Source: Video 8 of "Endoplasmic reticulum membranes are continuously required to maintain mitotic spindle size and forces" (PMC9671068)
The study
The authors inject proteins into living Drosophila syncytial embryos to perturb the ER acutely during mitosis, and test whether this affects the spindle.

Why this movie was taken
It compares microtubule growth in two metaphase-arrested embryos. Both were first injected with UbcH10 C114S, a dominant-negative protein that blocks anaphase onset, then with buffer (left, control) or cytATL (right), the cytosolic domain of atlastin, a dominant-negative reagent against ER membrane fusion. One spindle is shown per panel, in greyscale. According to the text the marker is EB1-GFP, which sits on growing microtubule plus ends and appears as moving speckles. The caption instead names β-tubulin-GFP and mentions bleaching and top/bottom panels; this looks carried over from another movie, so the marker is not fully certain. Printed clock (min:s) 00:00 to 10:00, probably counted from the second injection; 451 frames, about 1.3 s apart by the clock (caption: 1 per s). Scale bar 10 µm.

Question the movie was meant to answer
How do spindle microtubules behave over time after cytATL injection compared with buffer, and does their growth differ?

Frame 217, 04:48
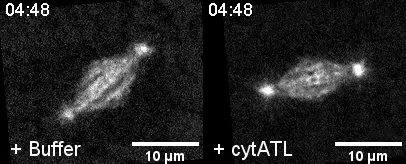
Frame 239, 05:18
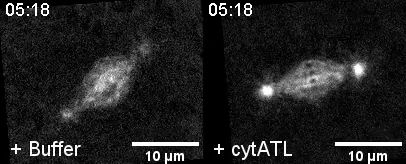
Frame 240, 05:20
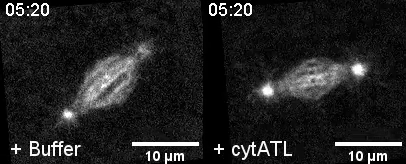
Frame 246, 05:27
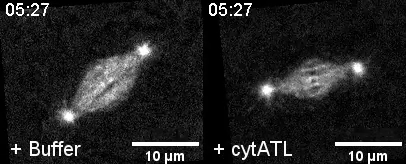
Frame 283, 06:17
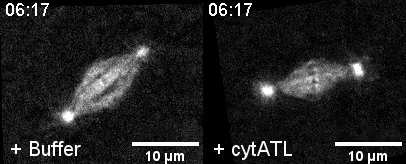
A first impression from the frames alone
The spindle body retracts from both centrosomes while the poles nearly hold their distance. Seen: under cytATL the body narrows from about 6.4 to 4.5 µm and shortens from about 10 to 6-6.5 µm after about 04:15, while the poles close only from about 14.3 to 13.6 µm. Dim necks persist from about 07:55 beside bright centrosomes, whereas buffer fibres keep reaching or refilling both poles. Established: in fly spindles, minus-end focusing and bridging fibres join the body to its centrosomes. Inference: this is more than proportional down-scaling, because the centrosome link is lost as well. The ER envelope may support pole focusing (Ncd, Asp, dynein) or confine the body separately from the asters. This is one spindle per embryo.

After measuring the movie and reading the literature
Damaged ER lets spindle body shrink from poles
When the internal membranes around a fly embryo's spindle are disrupted, the spindle body shrinks and pulls back from its centrosomes, leaving dim necks; the source paper already reports and measures this.

What is missing comes first: no z-stack of the neck, no minus-end or motor marker and no cutting test is available, so the cause is untested. One idea of mine, that poles close before the body detaches, failed in Video 6.

A fly syncytial spindle is a microtubule body whose tips meet two centrosomes. The reader proposed that cytATL makes the body retract from centrosomes that nearly keep their distance.

The event is seen in the one cytATL spindle of this movie. After frame 193 the body narrows from about 5.9 to 4.4 µm, while pole spacing falls only from about 14.1 to 13.5 µm. Junction signal drops on both sides, to 0.46 and 0.50 of the body, with bright centrosomes. Corrections: poles had already closed by about 1.5 µm, the neck forms gradually, and it never empties. 'Link lost' is too strong.

Buffer is not clean. Its right junction falls to about 0.5, and for a time its right gap (3.0-3.2 µm) exceeds the cytATL right gap of 2.5 µm. It is one-sided and goes with a dim centrosome, which I read as tilt or focus. From this movie alone the contrast would be weak.

The other movies carry it. Necks at both ends are seen in 6/8 cytATL versus 0/8 buffer spindles in Video 7 and 11/11 versus 1/10 in Video 6 at 9 min. In Video 6 the cytATL pole-to-body distance grows from 1.35 to 2.77 µm as net pole spacing hardly changes. Buffer also loosens, from 0.91 to 1.46 µm, and the arms differ at time zero, so cytATL appears to increase a weaker arrest effect. At matched pole spacing, the reader's own refuting test, the gap is still 2.7 versus 1.4 µm (10 versus 9 spindles). Each arm is one embryo.

The source paper already reports this. It names detachment of the spindle-pole MTOC, measures 0.4 versus 1.2 µm (Fig 4F, N=10 embryos), marks it in Fig 4C, and reports smaller spindles and split centrioles. Fig 4I shows the EB1 experiment itself. The mutant control leaves length unchanged, though Fig S5F marks a small width fall. The authors favour force balance through MTOC attachment; Ncd, Asp and dynein remain inference.

The nearest other paper I opened links ER overaccumulation to mini-spindles after Rab1 loss. What is left as new is a rough time course. The finding is sound, but it is the paper's own.

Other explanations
1. Tilt or focus drift. For: V8 buffer shows one-sided dimming of pole plus junction; its right gap reaches 3.0-3.2 µm; 3D not checked. Against: cytATL centrosomes stay bright; necks at both ends in 6/8 and 11/11 spindles of V7 and V6. About 4% as main cause; it may add.
2. Arrest ageing or plain loosening without cytATL. For: V6 buffer gap rises 0.91 to 1.46 µm and neck falls 0.90 to 0.69. Against: cytATL change is larger (1.35 to 2.77 µm) and differs at matched length. It contributes; about 3% as full cause.
3. Marker effect: few EB1 ends rather than fewer microtubules. Against: same with beta-tubulin-GFP and injected tubulin. About 2%.
4. Proportional down-scaling. Against: V8 width falls about 25% after frame 193 and poles about 4%; V6 width falls about 15% while net pole spacing hardly changes (14.7 to 14.5 µm) and the gap doubles. About 2%.
5. Bleaching or display scaling. Against: within-frame ratios. About 1%.
6. Split centrosomes biasing pole position. For: left V8 cytATL pole elongates along the axis from about frame 350, inflating its gap. Against: right pole splits across the axis and also has a neck. A bias, not a cause.

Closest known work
PMC9671068 (source, opened): same effect and reagent, quantified in Fig 4D-F; it gives end points, I add a rough time course.
PMC10690056 (opened): Rab1 loss in fly syncytial embryos gives ER overaccumulation at poles and short, weak 'mini-spindles' with poor centrosome-protein recruitment; cites the source. Same: ER disorder, small spindles. Differs: not acute; no pole detachment in the passages read.
PMC12393313 and PMC13380966 (abstracts only): C. elegans centriculum, an ER shell acting as a microtubule filter. Same: ER at centrosomes affects microtubules. Differs: no detachment in the abstracts.
PMC4802056 (abstract only): CEP215-HSET links centrosomes to spindle poles. Differs: human cells, motor-based, no ER.

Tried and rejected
Order 'poles first, detachment later': contradicted by V6. Backward tracking of V6 poles slid into the body; replaced by hand-picked poles at 0, 4.5 and 9 min. Body-edge extrapolation gave implausible lengths (20.7 µm). On-axis drops in a check were unstable at midzone gaps. Buffer body length above 2 µm was too noisy (10.5-16.3 µm). V6 buffer went from 11 spindles to 10 because one touches the image edge. Literature searches for Ncd, Asp or dynein pole detachment found no closer ER case.

